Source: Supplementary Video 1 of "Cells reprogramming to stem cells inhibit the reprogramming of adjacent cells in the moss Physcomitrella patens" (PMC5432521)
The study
The authors work with the moss Physcomitrella patens. They isolate single cells, or small groups of cells, from gametophore leaves (the leaves of the shoot-like moss body) and film them for days, to study cell fate after isolation and whether neighbouring cells influence it.

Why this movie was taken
It belongs to the basic description of the single-cell system. One gametophore leaf cell was isolated by hand with a carbon knife, removing as much debris as possible, so that it has no living neighbours. No hormone treatment is mentioned for this movie. It is a single bright-field panel in greyscale, with no fluorescent marker. The strain is not stated for this movie; the paper's wild type is Gransden 2004. Time after isolation, in hours, is printed at the upper right and runs from 0 h to about 59 h in the usable frames. There are 146 frames; the paper gives 10 or 20 min intervals for its time-lapses in general, but the interval for this file is not stated. Scale bar 20 µm.

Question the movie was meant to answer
What, if anything, happens to a differentiated leaf cell left without living neighbours, and when and where in the cell does any change appear?

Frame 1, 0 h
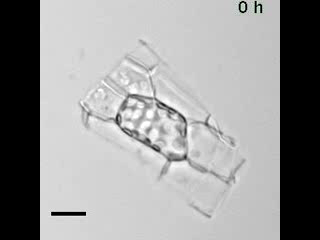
The system is one differentiated cell of a *Physcomitrella* gametophore leaf, whose blade is a single cell layer over most of its width. Such a cell normally photosynthesises and no longer divides. Its large vacuole presses the cytoplasm and chloroplasts into a thin layer against the wall, turgor keeps it taut, and plasmodesmata link it to its neighbours. In excised moss leaves, cells along the cut are known to re-enter the cell cycle and become tip-growing protonema stem cells (PMC5290140). This experiment asks whether a cell can change fate with no living neighbour at all, and where in the cell that change would begin.

At 0 h the cell looks intact and turgid: its outline is filled and angular, about 48 µm long, with no sign of the protoplast pulling away from the wall. Chloroplasts appear as discs across its face and as thin lenses in profile along the side walls, the peripheral arrangement a central vacuole imposes. The surrounding cells have been cut open, leaving mostly empty walls; two at one end retain granular remnants, probably chloroplast debris. The cell therefore keeps its wall and a scaffold of dead walls, but has probably lost all symplastic exchange. No bulge or new cross wall is visible, so its leaf-cell form is the baseline.

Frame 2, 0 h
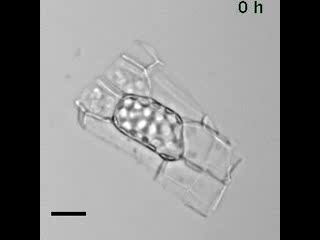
The isolated cell is still alive in its leaf-cell form and has not visibly begun to change fate. The clock still reads 0 h, and its length and width are unchanged, with no bulge or cross wall. The protoplast stays pressed to the wall all round, so the plasma membrane and vacuole probably survived the cutting and still hold turgor.

Chloroplasts now appear as discs over more of the face, including the end that looked emptier before, and as lenses at different places along the walls. Some may have moved, since moss chloroplasts travel on actin and microtubules in response to light. But the focal plane also shifted, which could account for this and for the slightly softer corners. The walls of the neighbours remain empty or hold the same granular remnants, with no sign of a living protoplast.

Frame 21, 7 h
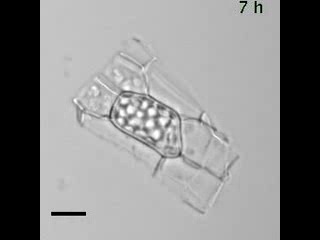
The isolated cell is alive and rearranging its interior, but shows no outward sign of a new fate at 7 h. Its chloroplasts keep changing position, while the granules in the dead neighbours hold theirs. That contrast argues for active transport in living cytoplasm and makes a focus shift a weaker explanation for the earlier movement.

The redistribution has a direction. Chloroplasts seen as dark lenses along the side walls at 0 to 2 h become sparser by about 4 h, and at 7 h those walls are nearly clear, with most chloroplasts lying as discs across the face. A few narrow profiles remain at the end nearest the empty walls. In moss, weak light draws chloroplasts to the broad faces, so this is probably adjustment to the imaging light. Early cytoplasmic reorganisation after wounding is also possible.

The outline keeps its size and angles, so turgor holds, and no bulge or division wall shows. Any reprogramming under way would be at the level of gene expression, invisible here.

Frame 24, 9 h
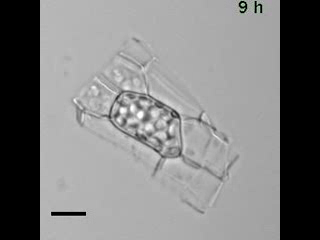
The isolated cell is still moving its chloroplasts, but between 7 and 9 h the trend toward the broad faces partly reverses. Several chloroplasts return to the side walls as dark lenses: a row builds up along one long wall by 8 h and reaches the corner by 9 h, while a smaller group gathers along the opposite wall. At the narrow end, the thin profiles seen at 7 h give way to a chloroplast lying in the corner. Debris in the dead neighbours looks the same throughout, so refocusing is an unlikely cause.

This weakens my earlier reading of steady, light-driven movement to the faces; ongoing shuffling along the cytoskeleton, probably actin and microtubules, fits better. Chloroplasts gather at no single site, so the cell shows no sign yet of choosing a growth pole. With its outline unchanged and no bulge or new wall, it remains a turgid, active leaf cell in form.

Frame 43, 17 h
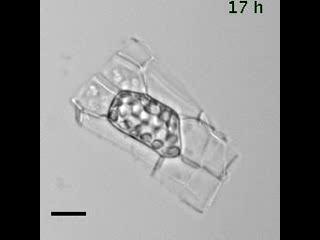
The isolated cell keeps reorganising its interior through 17 h without committing to visible growth or division. Along one long wall, chloroplasts that were pressed flat as dark lenses give way from about 11 h to rounder discs with clear outlines, forming a loose row by 16 h; others take similar positions at the blunt end and along the opposite wall. Some now sit slightly inward from the wall, so the peripheral cytoplasm may be thickening as the vacuole yields space, or the chloroplasts may simply have turned their faces. A small focus change could sharpen their rims, though the debris in the dead neighbours looks much the same.

Movement is uneven: one large chloroplast stays in the narrow corner throughout, changing only its apparent shape, while others shift between frames. That does not yet mark a growth pole, because chloroplasts still line most of the periphery. The unchanged outline, with no bulge or cross wall, means any reprogramming remains hidden.

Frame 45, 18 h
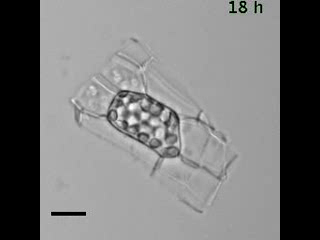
The isolated cell remains a living leaf cell in form, with only small chloroplast movements between 17 and 18 h. Along one long wall the chloroplasts keep their order in a loose row and shift by no more than about their own width, while the large one stays in the narrow corner. Along the opposite wall the change is greater: a pale-centred chloroplast gives way to two darker, rounder discs. These have probably slid or turned within the peripheral cytoplasm, since the debris next door barely changes, although chloroplasts rising or sinking through focus would look similar.

The row still sits slightly inside the wall, so the arrangement persists, but it does not show whether the cytoplasm has thickened. No pole has been cleared or filled, and there is no bulge or new wall. In excised leaves of this moss, outgrowth typically takes a day or more, so this quiet exterior does not argue against hidden reprogramming.

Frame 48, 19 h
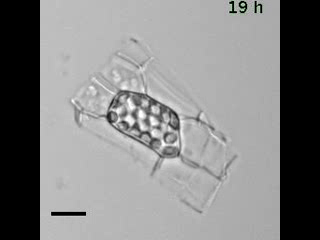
The isolated cell shows no visible step toward growth or division between 18 and 19 h; it only goes on repositioning chloroplasts in its peripheral cytoplasm. The extent of movement differs around the cell. Along one long wall the chloroplasts keep their order and mainly change spacing, bunching and loosening by about their own width or less, and the large one stays in the narrow corner. Near the shoulder on the opposite side, faint overlapping profiles give way to one dark, well-outlined chloroplast against the wall. At the blunt end, a disc comes into clear view beside the wall and is lost again within the hour.

These local, reversible shifts fit short moves or turns along the cytoskeleton, although small changes in depth could look the same. They set up no lasting gradient toward either end, so they do not indicate polarity. The intact outline still implies turgor, and any reprogramming remains invisible in bright field.

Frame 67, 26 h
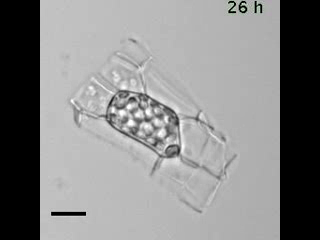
The cell is redistributing its chloroplasts on a larger scale than before, but still without visible growth or division. Between 19 and 21 h chloroplasts draw apart near the narrow end, clustering under the shoulder and along one long wall and leaving a clear band that cuts off two in the narrow corner. The band is filling by 22 h and gone by about 24 h, so it was not a division site or a lasting pole. It was probably cytoskeleton-driven streaming that briefly exposed vacuole or chloroplast-free cytoplasm; a passing nucleus is possible but cannot be identified here.

From 24 to 26 h the row along the long wall breaks up, and chloroplasts pack across the broad face much as at 7 h. This weakens my suggestion that the row reflected thickening peripheral cytoplasm. One chloroplast still occupies the narrow corner, perhaps simply confined there. The dead neighbours hardly change, and the intact outline, with no bulge or cross wall, shows the cell still turgid and outwardly uncommitted.

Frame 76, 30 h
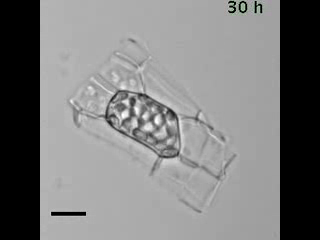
The isolated cell is still shuffling its chloroplasts without visible growth or division, and the packed arrangement across its broad face loosens only slightly by 30 h. The large chloroplast in the narrow corner goes from a thick, dark oval at 26 h to a flatter lens against the end wall by 30 h, most simply by turning edge-on while staying in place. A dark-rimmed chloroplast comes into clear view at the opposite shoulder by 28 h and remains there, and another appears beside the long wall at 29 h and also stays.

At 30 h the chloroplasts near the blunt end look more separated, with thin lines between them that could be cytoplasmic strands; a small focus change could also reveal these. Chloroplasts still occupy both ends, so no growth pole is evident. The outline remains taut, with no bulge or cross wall. If the cell has re-entered the cell cycle, bright field does not yet show it, because the nucleus cannot be identified.

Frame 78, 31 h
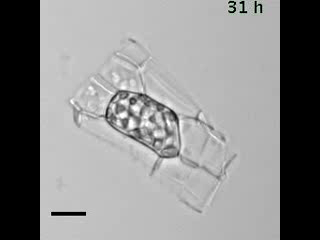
The isolated cell keeps its leaf-cell form and turgor between 30 and 31 h, with only local chloroplast movements inside. The chloroplast in the narrow corner thickens from a flat lens back toward an oval, so the flattening I noted at 30 h was a reversible turn or tilt and no lasting change at that end. Near the blunt end, an elongated dark profile becomes a small, round, dark-rimmed disc and holds its place, as a chloroplast turning its face would. The curved outline in the nearby corner is lost, and the fine lines beside it are no longer distinct, which weakens my suggestion of cytoplasmic strands there.

Along one long wall, well-outlined discs give way to fainter, overlapping profiles, probably through short cytoskeletal moves, though shifts in depth could contribute. Chloroplasts remain at both ends, and there is no bulge or cross wall, so neither a growth pole nor a division plane is evident.

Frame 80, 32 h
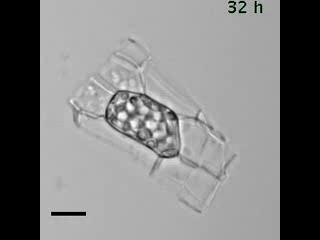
The isolated cell keeps its leaf-cell form through 32 h, but one round body now stands out beside a long wall, roughly midway along the cell. A disc has occupied this spot, within about 2 µm, since about 29 h; it fades to a grey patch at 31 h, then sharpens within the hour into a dark-rimmed disc about 8 µm across. Its fading and return are probably changes of depth or tilt. It could be a large chloroplast that stays put while others move. It could equally be the nucleus: in reporter-labelled isolated cells of the same study the nucleus is about 8 to 10 µm wide and lies near mid-cell from 34 h, but nothing inside this disc identifies it.

Next to it, a small ringed body, probably a chloroplast, slides along the wall away from the narrow end by about its own width, consistent with short cytoskeletal transport. The chloroplast in the narrow corner flattens again, another reversible tilt. Chloroplasts remain at both ends and the taut outline shows no bulge or cross wall, so the cell has set up no visible growth pole or division plane.

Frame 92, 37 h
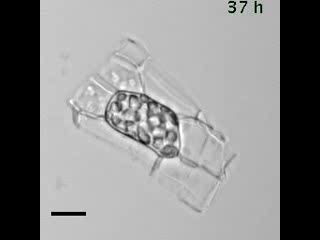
The isolated cell reorganises its interior more broadly between 32 and 37 h, still without visible growth or division. By 34 to 35 h chloroplasts lie as well-outlined discs around much of the periphery. By 37 h similar discs also extend across the cell, separated by pale gaps, where at 32 h it showed a blurred mosaic. The dead neighbours' debris changes little, so chloroplasts have probably moved or turned within the cell's depth. The gaps may be vacuole or cytoplasm; a retreating vacuole with spreading cytoplasm would suit a cell preparing to divide, but that is a guess.

The round body beside the long wall holds its place to about 34 to 35 h while chloroplasts around it shift, then loses its outline and is replaced by smaller dark profiles by 37 h. Several hours at one site would suit either an anchored nucleus or a slow chloroplast, and bright field does not separate them. The narrow-corner chloroplast thickens again into a dark oval by 36 h, as it has before. Chloroplasts occupy both ends, and the taut outline shows no bulge or cross wall, so no growth pole is visible.

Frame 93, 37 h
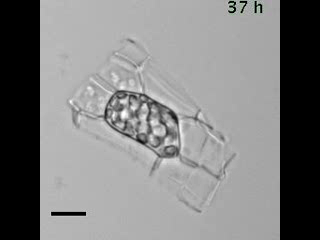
The isolated cell rearranges much of its interior within the same clock hour, still without visible growth or division. The separate discs of the previous frame give way to pale bodies joined by dark, winding borders across mid-cell. These borders are most likely the edges of touching or overlapping chloroplasts. They bend around individual bodies and none makes a clean line from wall to wall, so I do not read them as a new cross wall; cytoplasmic strands remain possible.

In the narrow corner, the broad oval chloroplast becomes a smaller, dark-rimmed disc set to one side, exposing grey, finely granular material beside it. It has probably turned or shifted, uncovering cytoplasm, though a small focus change may contribute. Cytoplasm gathering at one end could precede tip growth, but this corner has changed reversibly before. The gaps I noted have been redrawn so quickly that they give little support to a retreating vacuole. The outline remains taut, with no bulge.

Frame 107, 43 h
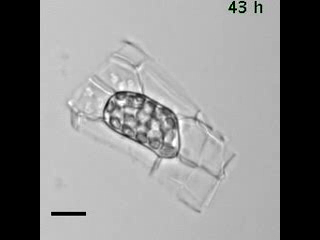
The isolated cell keeps reorganising its chloroplasts from 37 to 43 h, and may be starting to expand slightly, though it has not divided. Its blunt end moves outward by about 1 µm and its corners there look rounder. The dead walls joined to that end shift the same way, while those beyond the narrow end hardly move. Mild turgor-driven stretching of a loosening wall could explain this, but so could a small tilt of the cell, and it is not a localised bulge.

The winding borders across mid-cell break up by 40 h as chloroplasts regroup into separate discs, which supports chloroplast edges over a cross wall. From 40 to 42 h a few discs line the end wall near the shoulder, beside a faint boundary that does not last as a clear partition.

In the narrow corner, a dark-rimmed disc and a broad grey oval alternate, so the grey material I called exposed cytoplasm is probably mostly a chloroplast turning, with no lasting cytoplasmic cap there.

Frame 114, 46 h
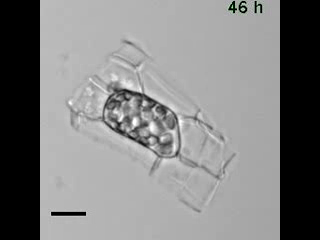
The isolated cell may be starting to grow out at its blunt end, which would be its first visible polarity. Through 45 h that corner has a clean outline. Early in the 46 h mark a faint grey smudge appears just outside it, and within the hour a dark, blurred patch about 8 µm wide lies over the wall junction with a dead neighbour. Because the patch touches the living cell and is out of focus, it is probably a young protrusion rising above or below the plane, where the wall has loosened and turgor pushes it out, as in the tip growth of protonema.

Leaked cytoplasm or debris that drifted in is possible, but the cell keeps its taut outline and mobile chloroplasts, which argues against a large rupture. The slight outward shift I noted at this end by 43 h fits early expansion, though weakly. Chloroplasts still fill most of the cell, and no cross wall is visible, so division has not been shown.

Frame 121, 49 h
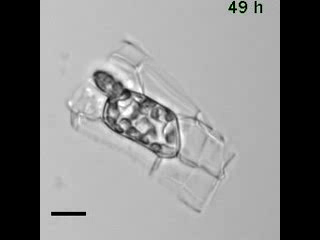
The isolated cell is now growing out from one corner of its blunt end, so a differentiated leaf cell without living neighbours has set up a growth axis. The blurred patch enlarges through 47 h, and by 48 h it is a sharply outlined finger joined to the cell. By 49 h it is roughly 19 µm long and 9 µm wide, with a rounded tip. This makes leaked cytoplasm or debris unlikely. Its sudden clarity partly reflects a change in focus, so speed is uncertain, but a few micrometres per hour would suit chloronema-like tip growth, where vesicles deliver soft wall at the apex and turgor extends it.

Dark bodies inside the finger are probably chloroplasts carried in with cytoplasm, while pale gaps, probably vacuole, widen in the parent cell. The parent's outline now looks double in places, through focus or slight protoplast withdrawal. A dark curved profile crosses the narrow base at 49 h; it could be a chloroplast or a new cross wall, so division remains unproven.

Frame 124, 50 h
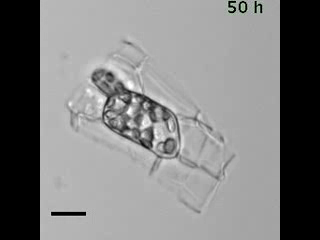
The isolated cell keeps its new growth axis, and by 50 h a possible division wall appears inside the parent. A smooth curved edge, not seen at 49 h, now crosses the blunt end and sets off the corner that bears the outgrowth, about four hours after the protrusion was first visible. It could be a new cross wall or, in a single frame, a chloroplast rim. In a reporter-labelled isolated cell of the same study, mitosis followed protrusion by two to three hours and the wall formed inside the old cell, short of the neck, so this place and timing are plausible. A thinner line at the outgrowth's base may simply be the parent's old wall edge.

The tip advances only about 1 µm. The finger loses its pinched middle and becomes a nearly parallel-sided cylinder with a blunt dome. Four or so separate chloroplasts come into view inside, some close to the apex; cytoskeletal transport probably carried them in, though refocusing may have made them distinct. A chloroplast-rich tube suits a chloronema-like identity, but shape alone cannot prove it. The dark curved profile at the base is gone early in the interval, so it was probably a chloroplast.

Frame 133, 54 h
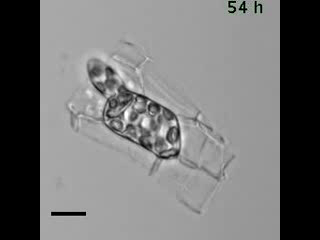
The outgrowth is now extending at its apex, and the possible division wall inside the parent is becoming more convincing. The tip moves little to 52 h, then brings the total advance to about 6 to 7 µm by 54 h. The dome becomes pale for the last few micrometres, with chloroplasts close behind. Tip growth, in which secretory vesicles probably add soft wall that turgor stretches, fits this. In this moss, caulonemata keep chloroplasts 9 to 15 µm from the apex while chloronemata do not exclude them (PMC3476433), so the short clear zone suits a chloronema better.

Within the blunt end, the curved boundary that appeared at 50 h stays in nearly the same place, blurs at about 52 h, then sharpens by 53 h. At 54 h it runs almost from wall to wall as a thin double line, setting off the corner that bears the outgrowth. Its persistence while chloroplasts move beside it makes a new cross wall, separating a tip-growing daughter from the leaf cell, the likelier reading; without a wall or nuclear marker it is not proven. The thin line at the outgrowth's base fades, making it a weaker candidate.

In the parent, more chloroplasts line the periphery from 52 h, around a paler, probably vacuolar, interior.

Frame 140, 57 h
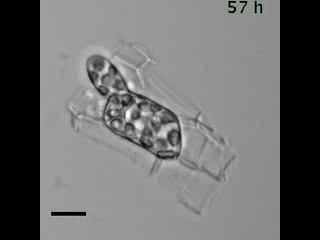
The outgrowth is still extending, but more slowly: its tip advances only about 2 µm between 54 and 57 h, against about 6 to 7 µm in the previous interval. Five or six chloroplasts now spread along it. The foremost follows the apex closely, leaving only a narrow clear dome, as in chloronemata, whose chloroplasts are not kept out of the tip.

The curved boundary inside the blunt end keeps its place throughout. It is a clear double line to about 56 h; by 57 h a dark chloroplast lying against it hides part of its length, but the edge between the corner and the pale, probably vacuolar, space beside it has not shifted. A chloroplast rim or cytoplasmic strand would be expected to move over these hours, so this supports a cross wall that separates the corner and outgrowth from the rest of the leaf cell, though bright field cannot show that it is complete.

At the outgrowth's base, a chloroplast-poor neck opens beside a thin line across the parent's end. The line is probably the edge of the old parent wall around the opening, so the base is the weaker candidate for a division site.

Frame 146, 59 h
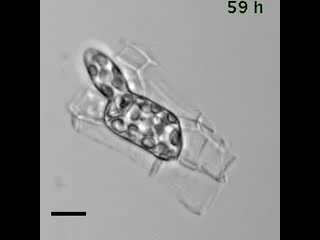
The outgrowth keeps extending at its apex, while the probable division wall inside the parent's blunt end stays in place. The tip advances by about 4 µm from 57 to 59 h, roughly twice the previous interval's gain, bringing the outgrowth to about 33 µm. Its dome becomes paler and narrower as the foremost chloroplast lags slightly behind, fitting tip growth in which vesicles probably supply wall material at the apex.

Within the parent, the smooth curved boundary is again clear as a double line by 58 h, running from the long wall near the outgrowth toward the opposite wall, where it lay at 54 h. It holds its place to 59 h while nearby chloroplasts change shape. By contrast, the thin line at the outgrowth's base disappears, and a chloroplast lies across the neck at 58 h, which shows that the neck is open. The likeliest reading is a daughter comprising outgrowth and corner, cut off from the remaining leaf cell, though bright field alone cannot confirm a finished wall or two nuclei.

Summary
This differentiated moss leaf cell changed its growth programme after losing its living neighbours. At 0 h it was angular and turgid inside a scaffold of dead walls. Until about 37 h it kept its leaf-cell form, lengthening by only about 1 µm, while its chloroplasts moved repeatedly and reversibly, probably along the cytoskeleton. No arrangement predicted a growth pole. Between 37 and 46 h it lengthened by about another 1.5 µm as its blunt end rounded and moved outward. At 46 h a blurred patch appeared at one corner there, and by 48 to 49 h it was a distinct finger. Turgor probably pushed out a locally loosened wall, with vesicles supplying new material. Chloroplasts entered the finger and followed within a few micrometres of its pale apex, as suits a chloronema, whose chloroplasts are not kept out of the tip (PMC3476433). The tip advanced unevenly, and by 59 h the outgrowth was about 33 µm long. A curved boundary inside the blunt end, first seen at 50 h and sharp by 53 to 54 h, held its place to 59 h, partly hidden by chloroplasts at 57 h. It probably separates a tip-growing daughter from the remaining leaf cell.

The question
The movie answers the question partly. It clearly shows that this cell survived and began polarised outgrowth without living neighbours. The 46 h frames give the first sign, 48 to 49 h make it unmistakable, and 59 h shows a chloroplast-containing, protonema-like filament. The change arose at one corner of the blunt end, although focus leaves its exact onset uncertain. Division is likely but unproven: the internal boundary that appears at 50 h and stays put suggests a new wall, without showing nuclei or a completed partition. In a reporter-labelled isolated cell of the same study, mitosis and a wall inside the parent followed protrusion within about four hours, which supports that reading. Stem-cell identity would need repeated divisions or markers. One cell cannot show how common this response is, what neighbours normally do, or when hidden reprogramming began.

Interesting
The blunt end rounds and the cell lengthens faster before the finger is visible (37 to 46 h), while the dead walls beyond the narrow end keep their spacing. General wall loosening may precede focused tip growth. I am moderately unsure, because tilt could contribute; three-dimensional membrane imaging and wall-stiffness measurements would test it.

The finger precedes the internal boundary by about four hours, and that boundary lies inside the parent, while the neck looks open. Polarity may therefore be set before division, with the daughter inheriting a piece of the old cell. I am fairly confident of the visible order, less of the wall; nuclear, microtubule and callose markers would show when and where division occurs.

Growth starts at a corner beside dead neighbours that retain remnants. Local wall geometry, contact with debris or inherited leaf polarity could bias the site. With one cell, this is a guess. Recording leaf orientation in many isolated cells, with and without remnants, and imaging ROP GTPase or actin before outgrowth could separate these possibilities.

